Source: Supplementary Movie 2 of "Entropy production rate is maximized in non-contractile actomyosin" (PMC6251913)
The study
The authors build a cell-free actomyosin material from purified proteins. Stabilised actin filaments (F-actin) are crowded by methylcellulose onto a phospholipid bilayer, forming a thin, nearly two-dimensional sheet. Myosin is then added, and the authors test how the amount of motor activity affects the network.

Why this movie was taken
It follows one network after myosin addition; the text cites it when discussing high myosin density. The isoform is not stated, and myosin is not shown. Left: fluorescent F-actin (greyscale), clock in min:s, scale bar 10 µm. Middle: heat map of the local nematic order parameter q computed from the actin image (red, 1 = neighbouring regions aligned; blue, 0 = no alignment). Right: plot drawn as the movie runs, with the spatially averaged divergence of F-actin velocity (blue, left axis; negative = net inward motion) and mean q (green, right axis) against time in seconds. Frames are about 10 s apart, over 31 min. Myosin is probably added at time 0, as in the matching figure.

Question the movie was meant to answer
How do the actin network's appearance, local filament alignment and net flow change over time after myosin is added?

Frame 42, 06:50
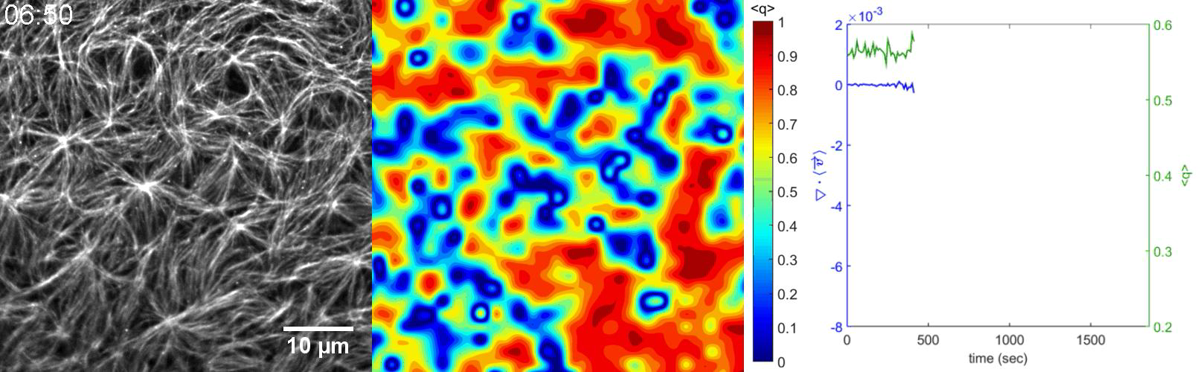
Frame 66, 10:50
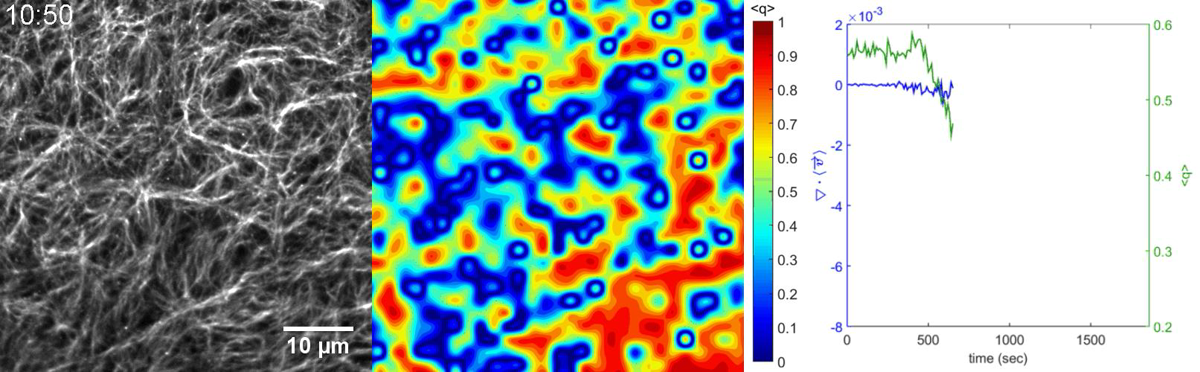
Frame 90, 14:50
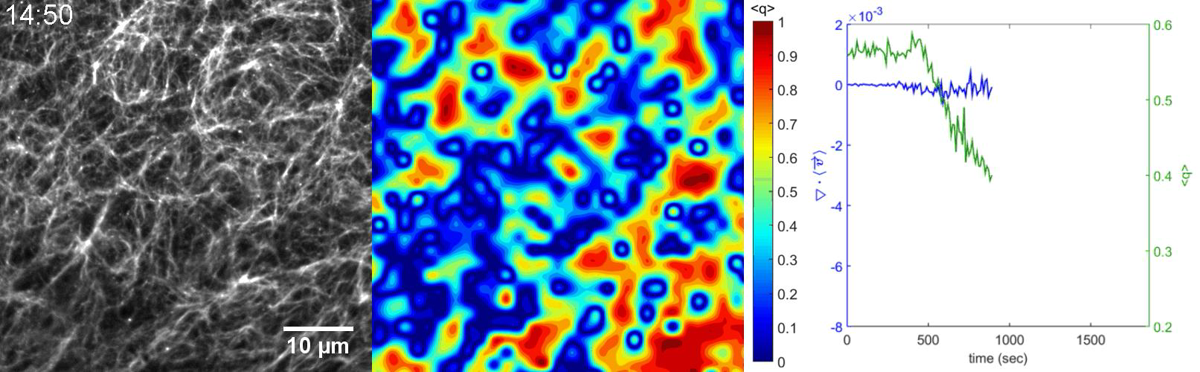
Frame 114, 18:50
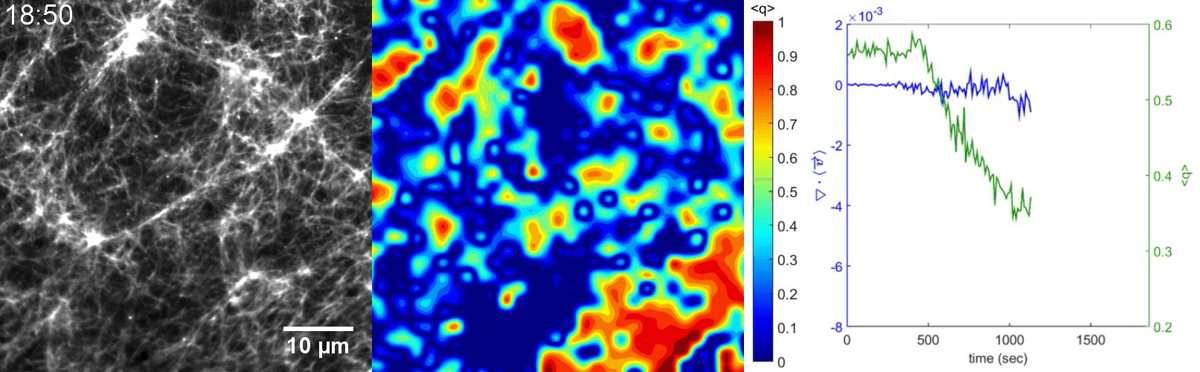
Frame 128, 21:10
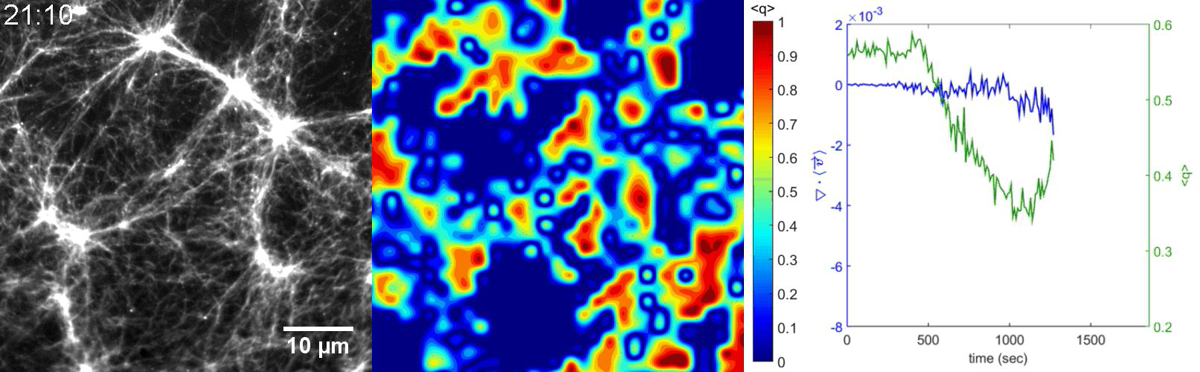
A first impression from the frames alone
Motors scramble filament order about nine minutes before the sheet contracts. Seen: from about 07:30 bundles bend, kink and cross, and mean q falls from about 0.57 to below 0.4. Divergence only swings around zero until about 16:40. Established: slender filaments buckle under compression, and in similar networks bending supports contraction. Inference: there is a separate disordering regime in which forces cancel locally, and the sheet crosses from it into contraction. Scrambling could be a needed step, or simply what a lower motor load does while myosin accumulates.

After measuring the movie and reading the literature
Motors scramble actin before the sheet contracts
After myosin is added, actin filaments lose their parallel order for about nine minutes before the sheet visibly pulls together; this is real in this one movie, but the authors already report it from the same movie.

The first reader's sequence is in the pixels of this one movie. For 400 s the sheet is quiet, with mean q at 0.563±0.004. Bundles then bend and cross; q is lastingly below baseline from 500 s and reaches 0.374 by 1000 s. Clear inward flow comes later: divergence passes -0.5e-3 /s at 1040 s and the paper's contractile cut-off, -2e-3, at 1320 s. My own order measure follows the plotted q at r = 0.967.

It is not an imaging fault. Most brightness loss is in the first 240 s, when order does not fall; dimming does nothing and blur moves coherency the wrong way. Order rises in the motor-free movie, and falls from 0.44 to 0.235 in the one non-contractile myosin movie as myosin spots accumulate. So scrambling does not need contraction, in 1 of 1 movies able to show it. None of the five other movies opened can test the full sequence; Fig. 2b shows it in a plotted contractile run.

One phrase needs care. Divergence before 16:40 is small but mostly negative: 44 of 55 frame pairs, mean -0.168±0.029e-3 /s. I do not claim this as true inflow, because the same method is also negative in the motor-free movie (-0.51±0.14e-3) and slightly so in the stable one (-0.078±0.017e-3). The plotted trace hints that it fades at 750-1000 s; my flow does not. Flow persistence is near zero at 600-970 s and rises to 0.24 and then 0.58 in contraction, but it was weakly positive at 300-600 s too.

The interpretation is partly supported. Disorder at low net flow is seen. That motors cause it in this movie is inferred, because myosin is not imaged. Local cancellation of forces is not measured, since the spread of local divergence is larger without motors. Whether scrambling is needed for contraction is untested.

The source paper already has the finding. It says, citing this movie, that loss of q precedes the drop in divergence and suggests non-contractile dynamics. Fig. 2 plots contractile and stable networks, Fig. 4 shows bending rising with myosin number before contraction, and Fig. 5 shows transverse plucking and later alignment. The supplementary images could not be displayed; their captions were read. The nearest other paper opened is PMC5007339, which has the motor-density threshold.

Most likely account, about 85%: sub-threshold motors bend filaments locally until coherent contraction takes over. Nothing secure is left as new.

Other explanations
1. One ramp of motor activity, with q simply more sensitive than mean divergence; no separate regime (about 40% as part of the account; overlaps with the main one). For: slow myosin accumulation in Movie 3 and small negative divergence from 450 s. Against: Movie 3 loses half its measured order without reaching contraction, and the paper's stable state lasts up to 1 h. Not separable here without myosin images.
2. Order loss is itself early weak contraction (about 25% as a partial contributor). For: 44 of 55 frame pairs negative, about 8% summed. Against: size is small, and the same method is negative in motor-free Movie 1, so it may be bias.
3. Scrambling is a required step (about 15%). For: it comes first here and in Fig. 2b. Against: temporal order only; at constant motor density the paper ties contraction to motor-filament alignment. Untested.
4. Bleaching, defocus, display scaling (under 3%). Rejected by checks.
5. New unaligned filaments arriving or crowding decaying (about 5%). Against: crowding raises order in Movie 1. A motor-free sheet imaged after crowding is stated stable for 1000 s (caption only).

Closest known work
PMC6251913 (source, opened): same movie, same finding, same interpretation of a disordered non-contractile state. Left as new: nothing secure; only the small negative divergence during order loss, which may be bias.
PMC5007339 (Linsmeier 2016, opened by passages): nearest other paper; same assay family, contraction above a critical myosin density (0.56 per square micrometre, Hill coefficient 11), buckling affects rate. Starts from disordered networks; the passages read do not time order loss.
PMC3545444 (Vogel 2013, opened by passages): myofilaments buckle, break and compact membrane-bound actin; no order parameter or lag in the passages read.
PMC9252981 (not opened, abstract only): theory that bending helps net contraction.
PMC3529094 (Murrell and Gardel 2012): not in the open collection, not tested.

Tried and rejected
Local divergence spread as evidence of cancelling forces: rejected, larger in motor-free Movie 1. Early inflow fading before contraction: rejected, not reproduced by all-frame flow. 'Negative at every sampled time in 450-750 s': true of the digitised trace, but own flow has 25 of 30 pairs negative, and the green and blue lines overlap there in the plot. Bleaching, blur, noise, duplicated frames. Persistence of local divergence gave little signal before contraction. Own order and flow measures were not used after about 1500 s, where actin is in asters and they depart from the paper's traces.

